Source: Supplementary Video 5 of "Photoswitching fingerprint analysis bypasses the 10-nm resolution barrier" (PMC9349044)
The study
The authors use DNA origami carrying fluorophores or docking strands at set spacings (18, 9, 6 or 3 nm, plus a single-site reference) to study single-molecule localization microscopy at very short distances. They compare two methods, dSTORM and DNA-PAINT.

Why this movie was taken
It is the 3-nm sample of the DNA-PAINT series. There are no cells: purified origami, each designed with four docking strands 3 nm apart, are fixed to a coverslip by biotin-NeutrAvidin. Imager strands (5 nM) carrying the dye Cy3B bind docking strands transiently; signal is Cy3B fluorescence, shown in grey. Single panel, widefield microscope with total internal reflection illumination, 561 nm excitation, EMCCD camera. Recorded at 100 ms per frame; the caption gives 30 min. The file has fewer frames than the 18,000 recorded, so how file frames map to real time is unsure. No clock is printed. Scale bar 2 µm.

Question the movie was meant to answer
How does the fluorescence signal from these origami behave over the recording at this docking-strand spacing?

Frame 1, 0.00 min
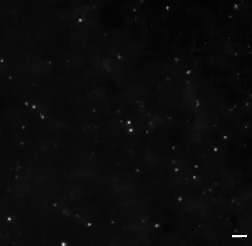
Each DNA origami is a folded DNA scaffold, held to the coverslip by biotin-NeutrAvidin and designed to present four single-stranded docking sites only 3 nm apart. Cy3B-labelled imager strands diffuse freely in solution until one hybridizes with a docking strand. The short duplex holds the dye within the evanescent field for typically a fraction of a second to seconds, then melts and releases it. Blinking therefore reflects binding and unbinding, and because fresh imagers replace bleached ones, the signal should in principle persist. At 3 nm, however, neighbouring duplexes and dyes are close enough that they might hinder one another's binding or interact photophysically, and the recording tests whether the blinking stays steady.

At this moment a few dozen origami probably carry a bound imager, seen as sparse, diffraction-limited spots on a dark background; origami with empty sites are invisible. Each spot is hundreds of nanometres wide, so its four sites merge into one. The brightest spots may carry more than one Cy3B, while dimmer ones may be dyes bound for only part of the 100 ms exposure or weakly excited. The faint, diffuse haze is probably unbound imager or out-of-focus material. Some spots could be imagers stuck to the glass; only repeated binding at the same place would identify a docking site.

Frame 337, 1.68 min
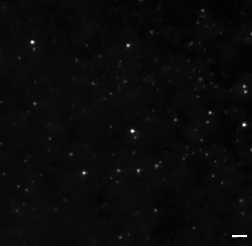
The docking sites keep turning over their imagers: almost every spot lit at the start is dark now, and origami elsewhere have lit up instead. Nearly all the spots change from one sampled frame to the next, so most bound states end within that gap (about 17 s, if the nominal timing holds). Imager dissociation or Cy3B bleaching would each darken a spot, and these frames cannot tell them apart.

The overall level of binding has not fallen. About 30 clear spots are lit, against 26 at the start. The faint spots are unusually many in this one image, well above the scatter of the images before it; they may be very short bindings or imagers passing close to the glass, and nothing here says which. New bindings are therefore roughly balancing losses, as expected when fresh imager comes from solution, with no sign yet that 3-nm crowding is shutting binding down. It could still be slowing binding, which needs a comparison with wider spacings.

Below the centre, a spot lies within about 0.12 µm of one lit at the start and may be the same origami binding again, though chance overlap is possible. The one near the centre is about 0.26 µm from its predecessor, so it is probably a neighbouring origami.

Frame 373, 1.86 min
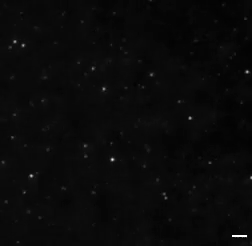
Imagers are probably bound for only a few seconds at most. At nominal timing, essentially all the lit origami swap within about 2 to 4 s, tightening the earlier limit of about 17 s, although the file's true pace is uncertain. The bright spots of the previous frame have gone dark and different origami now carry imagers.

Few if any places relight over these 10 s or so. That fits slow capture: at 5 nM, a docking site in typical DNA-PAINT waits tens of seconds to minutes between bindings. It gives no evidence for 3-nm interference, nor does it rule it out.

Fewer origami are lit now, and fewer brightly, but the number rises and falls over the interval without a trend, so this is probably chance and binding is still being replenished. The close doublets below the centre and near the upper left have members about 0.5 µm and 1.2 µm apart, so they are separate binding places, not neighbouring sites on one origami.

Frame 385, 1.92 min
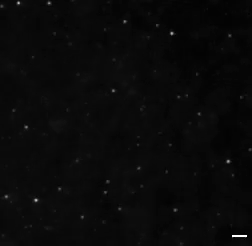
The docking sites have again exchanged essentially all their bound imagers. The bright origami of the previous frame are dark, others now carry Cy3B, and no bright site stays occupied or rebinds. About twenty origami are clearly lit, with several bright ones and many dimmer, so imager from solution is still replenishing what dissociates or bleaches. There are fewer dim spots, but no more than chance would give.

The swap happens all at once early in the interval, and the pattern then holds, faint haze included. Independent strands melting at random would not do this; the file apparently repeats each sampled image for about ten frames, so its 6,000 frames show only about 600 images, nominally 3 s apart. The exchange took place unseen between two such images. Bound states here therefore mostly end within about 3 s if the 30 min holds, in line with the earlier limit, but their true durations are not resolved, and any hindrance from 3-nm spacing stays undecided.

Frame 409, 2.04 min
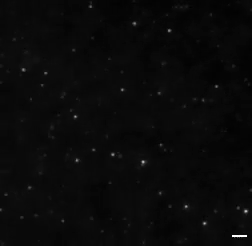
The docking sites have released or bleached essentially their whole set of bound imagers and captured new ones, and this time they do so three times in succession. Each new image lights a different set of origami, so no bright binding clearly carries over. The bindings are short compared with the gap between images, nominally about 3 s.

Occupancy stays roughly steady through these exchanges, with a few dozen lit origami and perhaps ten bright ones, so imager from solution still replaces what is lost. The most intense spots appeared partway through and were dark by the next image. They may have been two Cy3B on one origami or one dye bound for a full exposure; intensity alone cannot say which.

One origami left of centre, below the middle, may have rebound: it was dim at 1.92 min, apparently dark between, and is bright now within about 0.06 µm of the same place. Chance overlap remains possible. Nothing here shows 3-nm crowding extinguishing binding, but subtler hindrance remains untested.

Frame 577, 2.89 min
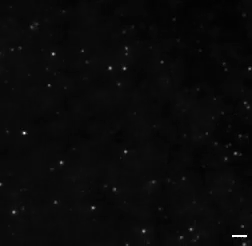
The origami keep replacing their bound imagers at a steady level of occupancy. Six further sampled images each light a different set, a few dozen strong, with no bright binding clearly lasting from one to the next. The brightest, right of centre partway through, is dark in the following image. The count wavers without falling, so fresh Cy3B imager is still making good what dissociates or bleaches.

The scarcity of clear repeats is informative too: if these are specific bindings, the lit origami are probably a small fraction of a much larger pool, each mostly empty. Low occupancy is expected at nanomolar imager and keeps neighbouring 3-nm sites from often being filled together, which would limit dye-dye interactions. Imagers sticking briefly to the glass would also rarely repeat, so this is not proof of specific docking.

The loose group of dim spots now at the right consists of places hundreds of nanometres or more apart, hence separate binding places, and probably clusters by chance.

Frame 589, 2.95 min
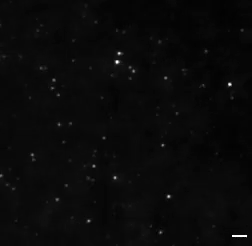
The origami exchange nearly all their bound imagers once more. The bright bindings of the previous image are gone and a different few dozen origami carry Cy3B, so capture from solution still balances dissociation and bleaching, with no visible loss of binding at 3-nm spacing.

The loose group at the right has dispersed, and few sites are lit there now. This supports a chance cluster of short bindings rather than a lasting aggregate of dye. The two brightest spots, above the centre, sit about 1 µm apart and so are separate origami; each could hold one dye bound for the whole exposure or more than one.

One dim spot near the top, left of centre, lies almost exactly where a dim spot lay before. It may be a rebinding or an imager that stayed bound, but with so many dim spots a single coincidence could be chance.

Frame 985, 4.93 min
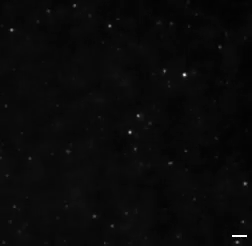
The origami keep capturing and losing imagers, and over this longer stretch no bright binding can be followed from one sampled image to the next. All the bright origami of 2.95 min are dark and others carry Cy3B, so most individual bindings end within the sampling gap, about 20 s if the nominal timing holds.

Bright bindings were plentiful until about 3.6 min, then somewhat scarcer, with about half a dozen now plus dozens of dim ones. This small drop lies within the earlier scatter, so capture from solution probably still keeps pace. In other DNA-PAINT work, reactive oxygen from excited dyes can slowly destroy docking strands, and fresh imager cannot repair that loss. A continuing decline would suggest such damage, but these frames do not yet show one.

A row of spots right of centre lit together around 4.3 min and had broken up by the next image, as expected if separate places bound at the same time by chance.

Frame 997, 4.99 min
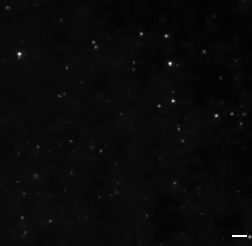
The origami swap nearly all their bound imagers twice in quick succession. Each image lights a different few dozen sites, so capture from solution still roughly matches loss. Bright bindings are about as numerous as before the slight drop at 4.93 min, or a little more so. That drop was therefore within the chance scatter, but one image cannot show whether docking strands are being lost slowly beneath it.

There are now two better candidates for repeated occupancy. An origami right of and below the centre is bright midway and much dimmer now, within about 0.1 µm of the same place. A fainter one left of the centre also stays lit in both images. Each could be an imager still bound, with the dimmer signal marking one released partway through the exposure, or a second imager captured by the same origami. Chance overlap is less likely for two such close matches, but not excluded.

The close pair toward the upper left is about 0.7 µm apart, so these are separate binding places, not 3-nm neighbours.

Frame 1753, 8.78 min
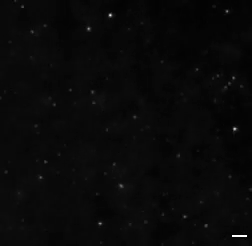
The docking sites go on capturing and releasing imagers for nearly four more nominal minutes, and binding has barely changed: about 24 origami are clearly lit per image, against about 25 over the first five minutes. Each sampled image lights a different set. Bright bindings are fairly numerous around 7.5 min, fall to only a few at 8.15 min, then partly return, with several bright origami and dozens of dim ones now. So brief a dip is chance fluctuation in the few bound imagers, not damage, though slow loss of docking strands remains possible.

The loose line of dim spots at the right lit up only in this last image. Its neighbouring members sit roughly 0.7 to 2 µm apart, so they are separate binding places, and a similar short row nearer the centre at 8.15 min has already gone dark.

No bright origami clearly rebinds between the sampled images. Over all the images so far, however, returns to the same place, within about 0.1 µm, are about one and a half times as frequent as chance would give, and they show no consistent shift. Some origami are therefore rebinding, and stage drift is not hiding their returns. Any hindrance at 3 nm still needs comparison with wider spacings.

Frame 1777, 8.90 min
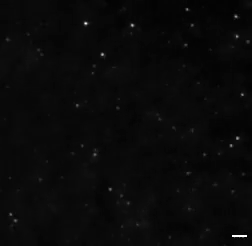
The docking sites turn over their imagers three more times in this short interval, while overall binding holds. Each image shows a largely new set of Cy3B-bearing origami, with about half a dozen bright ones each time and slightly more now, mostly in the upper and right parts of the surface. That is further evidence that the dip at 8.15 min was chance and that the docking strands can still bind imager.

One origami right of and below the centre is lit at almost exactly the same place in two successive images, with moderate brightness, and is dark now. It probably kept one imager bound longer than usual or captured a second, though a chance match remains possible.

The line at the right vanished by the next image, and the bright pair that appeared near it, about 1.1 µm apart, was not at the same positions. The line was therefore probably a chance group of short bindings, not one long-lived aggregate.

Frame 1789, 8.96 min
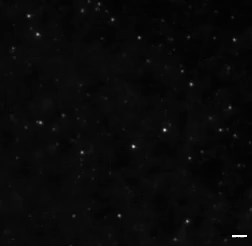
The docking sites exchange their bound imagers once more, and binding neither rises nor falls. The bright origami of 8.90 min, including the close pair at the right, are dark, and none of the bright spots now matches an earlier position to within about 0.4 µm. The new spots show no common displacement from the old ones, so drift does not explain the change; different origami carry Cy3B.

About ten bright bindings and dozens of dim ones remain, so capture from solution still offsets dissociation and bleaching. The strongest spots are about as bright as before, which suggests that illumination and focus are holding.

The concentration of bright bindings toward the top and right has loosened: the two strongest now lie near the centre, and others are spread across the surface. That earlier pattern was therefore probably chance, not a lasting patch of denser or more active origami. Any hindrance from 3-nm spacing remains untested here.

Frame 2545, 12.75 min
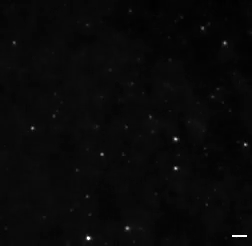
The docking sites keep capturing and losing imagers for almost four more nominal minutes, but fewer are now occupied at a time. Each sampled image lights a new set of origami, with no convincing bright binding that persists or returns. Averaged over all the images of this stretch, about 21 origami are clearly lit, against 24 over the previous four minutes and 25 over the first five, and with the faint spots included the fall is from about 75 to 65. This exceeds counting error and is the first clear sign of a slow loss of binding.

Single images scatter around that level as chance predicts. Around 11.48 min only about three origami are very bright and the area right of centre holds nothing but dim ones; by 12.11 min several moderately bright bindings are back, some in that area, so that dip was brief emptiness.

The average brightness of the lit spots has not changed, so failing focus or excitation is an unlikely cause. In other DNA-PAINT work, light exposure destroys docking strands, mainly through reactive oxygen from excited dyes, and fewer bindings follow (PMC6321339). That would fit here, but loss of imager from solution is not excluded.

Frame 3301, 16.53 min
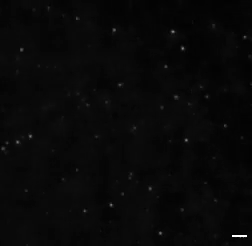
The docking sites keep exchanging imagers past the nominal halfway point, while the slow loss of binding continues: about 19 origami are clearly lit per image in this stretch, down from 21 in the last and 25 at the beginning. Strong bindings fall to two or three at 14.64 min, rebound at 15.27 min, and now give way to a dozen or so moderate spots plus many dim ones. Such swings are the chance scatter of a few independent bindings around a falling average, so the rebound does not argue against a gradual loss of docking strands, only against a sudden one.

No origami now matches the brightest earlier ones. One was still intense at 15.90 min, and lit spots are on average as bright as before, so a chance lack of full-exposure or double bindings is more likely than failing illumination or defocus.

The bright trio below the centre at 15.27 min was dark by the next image, and the row now at the left edge is new. Both have members roughly 1 to 2 µm apart, so they are separate binding places. One dim spot in the lower left lies within about 0.03 µm of one lit at 12.75 min, after apparent darkness, perhaps a rebinding, perhaps chance.

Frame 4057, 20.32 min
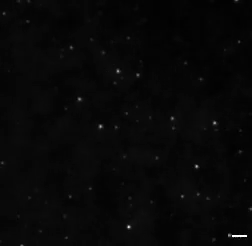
The docking sites go on turning over imagers two-thirds of the way through the nominal recording, at a level still drifting down: about 18 origami are clearly lit per image, against 19 in the last stretch and 25 at the beginning. Strong bindings dip to a handful around 18.43 min, climb to about ten at 19.06 min, drop to two or three at 19.69 min, and are back to about six now. Such swings fit random capture by mostly empty origami, and they sit on top of the slow fall without contradicting it. The fall is gentler now than between 9 and 16 min.

Intense bindings reappear by 17.16 min, so their absence at 16.53 min was probably chance rather than failing focus or illumination. The row at the left edge has also gone by then, as expected for unrelated short bindings.

Right of centre, two places brighten, go dark and brighten again (17.16 and 19.06 min; 18.43 and 19.69 min). Each return is shifted by about 0.25 to 0.3 µm, more than a typical origami's width, and in a different direction, so simple drift does not explain both. Neighbouring origami or chance are likelier than rebinding.

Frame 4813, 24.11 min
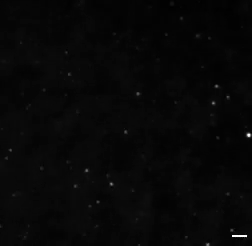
The docking sites keep swapping their imagers four-fifths of the way through the nominal recording, with binding still sustained but thinner: about 17 origami are clearly lit per image in this stretch, roughly a third fewer than in the first five minutes. Each sampled image lights a new set of origami, with no convincing bright binding carried over. Strong bindings fluctuate from about five to eight through 22.85 min, then thin at 23.48 min to a few of moderate brightness. Now one very intense binding stands near the right edge, with a handful of moderate ones. The single images vary by chance, but the lower average is well outside that scatter, so either docking strands have been lost or less imager is available.

Two isolated spots, one at 22.21 min and the one now, are among the most intense lately, so failing focus or excitation is unlikely to explain the sparser binding. Each might be two Cy3B on one origami, clustered origami, or one dye bound for the whole exposure; intensity alone cannot show whether 3-nm neighbours are filled together.

The trio at the right at 22.85 min, roughly 2 µm apart, was dark by the next image, consistent with separate short bindings.

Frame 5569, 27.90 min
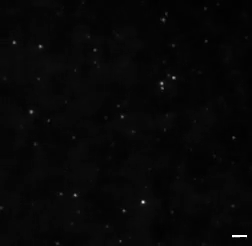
The docking sites are still capturing and releasing imagers near the end of the nominal recording, at a slowly falling rate: about 16 origami are clearly lit per image in this stretch, against 17 in the last and 25 at the beginning. At 24.74 min almost no origami is strongly lit, one of the sparsest moments so far, but the next sampled image holds a very intense binding, several moderate ones and many dim ones. About seven origami are bright now. The sparse image was mostly a chance low, since lost docking strands could not return so fast; the gradual fall in the average is a separate matter and has not reversed.

Right of the centre, toward the top, bright bindings appear at 26.00, 27.26 and 27.90 min, each about 0.4 µm further toward the right edge, with darkness at 26.63 min. They are probably neighbouring origami. Drift of one origami is ruled out, because other places relight within about 0.1 µm throughout the recording, one of them ten times between about 10 and 28 min.

The close pair there now is about 0.6 µm apart, again separate binding places. Sustained blinking rules out complete shutdown at 3 nm, but not slower binding or dye-dye interaction.

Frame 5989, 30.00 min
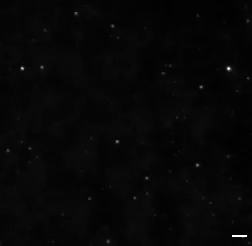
The docking sites are still capturing and losing imagers at the end of the nominal recording, with no shutdown, but binding has thinned: about 16 origami are clearly lit per image now, against about 25 in the first five minutes, a fall of close to 40%. Each sampled image lights a different set of origami, and no bright binding persists from one to the next. Strong bindings number about five to seven through 28.95 min, almost vanish at 29.30 min, then return at 29.65 min with two or three intense spots. Now two bright and several moderate ones are lit. That quick recovery marks a chance low within the slow decline.

The lit spots are as bright and as sharp as at the start, so the decline is a loss of binding events and not of excitation or focus. Light-driven destruction of docking strands is the likeliest cause, though less available imager would look the same.

The elongated spot at 28.95 min is probably two binding places roughly 0.4 µm apart, far more than 3 nm, and is dark by the next image.

Overall, 3-nm spacing is compatible with sustained DNA-PAINT blinking. This is probably because transient, sparse binding rarely fills neighbouring sites together; in dSTORM, permanently attached dyes this close can exchange energy (PMC13197066). Subtler hindrance needs binding statistics from the wider spacings.

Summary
The DNA origami capture freely diffusing Cy3B imager strands on their docking strands. Each short duplex holds its dye within the evanescent field until it melts or the dye bleaches; the origami then goes dark until it captures another imager.

The file holds about 600 images, nominally 3 s apart, and nearly every image lights a new set of origami. Only about 1% of spots are still at the same place one image later, so most bindings probably last less than about a second. Single images scatter as independent random bindings should: almost none strong at 24.74 min and near 29.30 min, each followed by recovery. Beneath this scatter, binding falls slowly and steadily. Clearly lit origami average about 25 per image in the first five minutes, 19 around 13 to 16 min and 16 at the end, a loss of close to 40%, and bright and dim spots fall alike. The spots that remain are as bright and sharp as at the start. Times are nominal, and the images are too far apart to resolve binding times.

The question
The signal stays as sparse, transient blinking to the end, with no early collapse, but its frequency declines gradually. Designed 3-nm spacing is therefore compatible with sustained DNA-PAINT binding, probably because neighbouring sites are rarely filled together.

The decline is not peculiar to 3 nm. Comparing the last fifth of each recording with the first, clear spots fall to about 71% for the single-site reference, 65% for 18 nm, 58% for 9 nm, 53% for 6 nm and 63% for 3 nm. Since the single-site reference also declines, close neighbours are not needed for it. The movie answers the question of persistence; any effect of spacing on binding rate or brightness needs traces of individual origami, and the four sites cannot be resolved in these raw images.

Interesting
1. Binding declines by nearly 40% while spot brightness holds, so excitation and focus are not the cause. Light-driven loss of docking strands is likeliest: in other DNA-PAINT work it came mainly from dye-generated reactive oxygen, spared unilluminated areas and was strongly reduced by oxygen scavengers (PMC6321339). Depletion of imager is not excluded. The decline is certain, its cause is moderately so. Move to an unexposed field: recovery there would favour strand damage, while adding fresh imager to the same field would test depletion.

2. Most lit places are seen only once, yet some relight repeatedly at the same spot, one of them ten times between about 10 and 28 min, with negligible drift. About fifty places light at least five times, where chance would give only one or two. These are probably docked origami; the single visits may be a large, mostly empty pool or imager sticking to glass. The repeats are certain, the split is not. Compare origami lacking docking strands and measure dark times per origami.

3. Occasional spots are much more intense (24.11 and 25.37 min). They could be two neighbouring imagers bound together, clustered origami or one full-exposure binding. Confidence is low. Look for stepwise intensity drops against the single-site reference; measure fluorescence lifetime and anisotropy to test for quenching and energy transfer between neighbouring Cy3B.

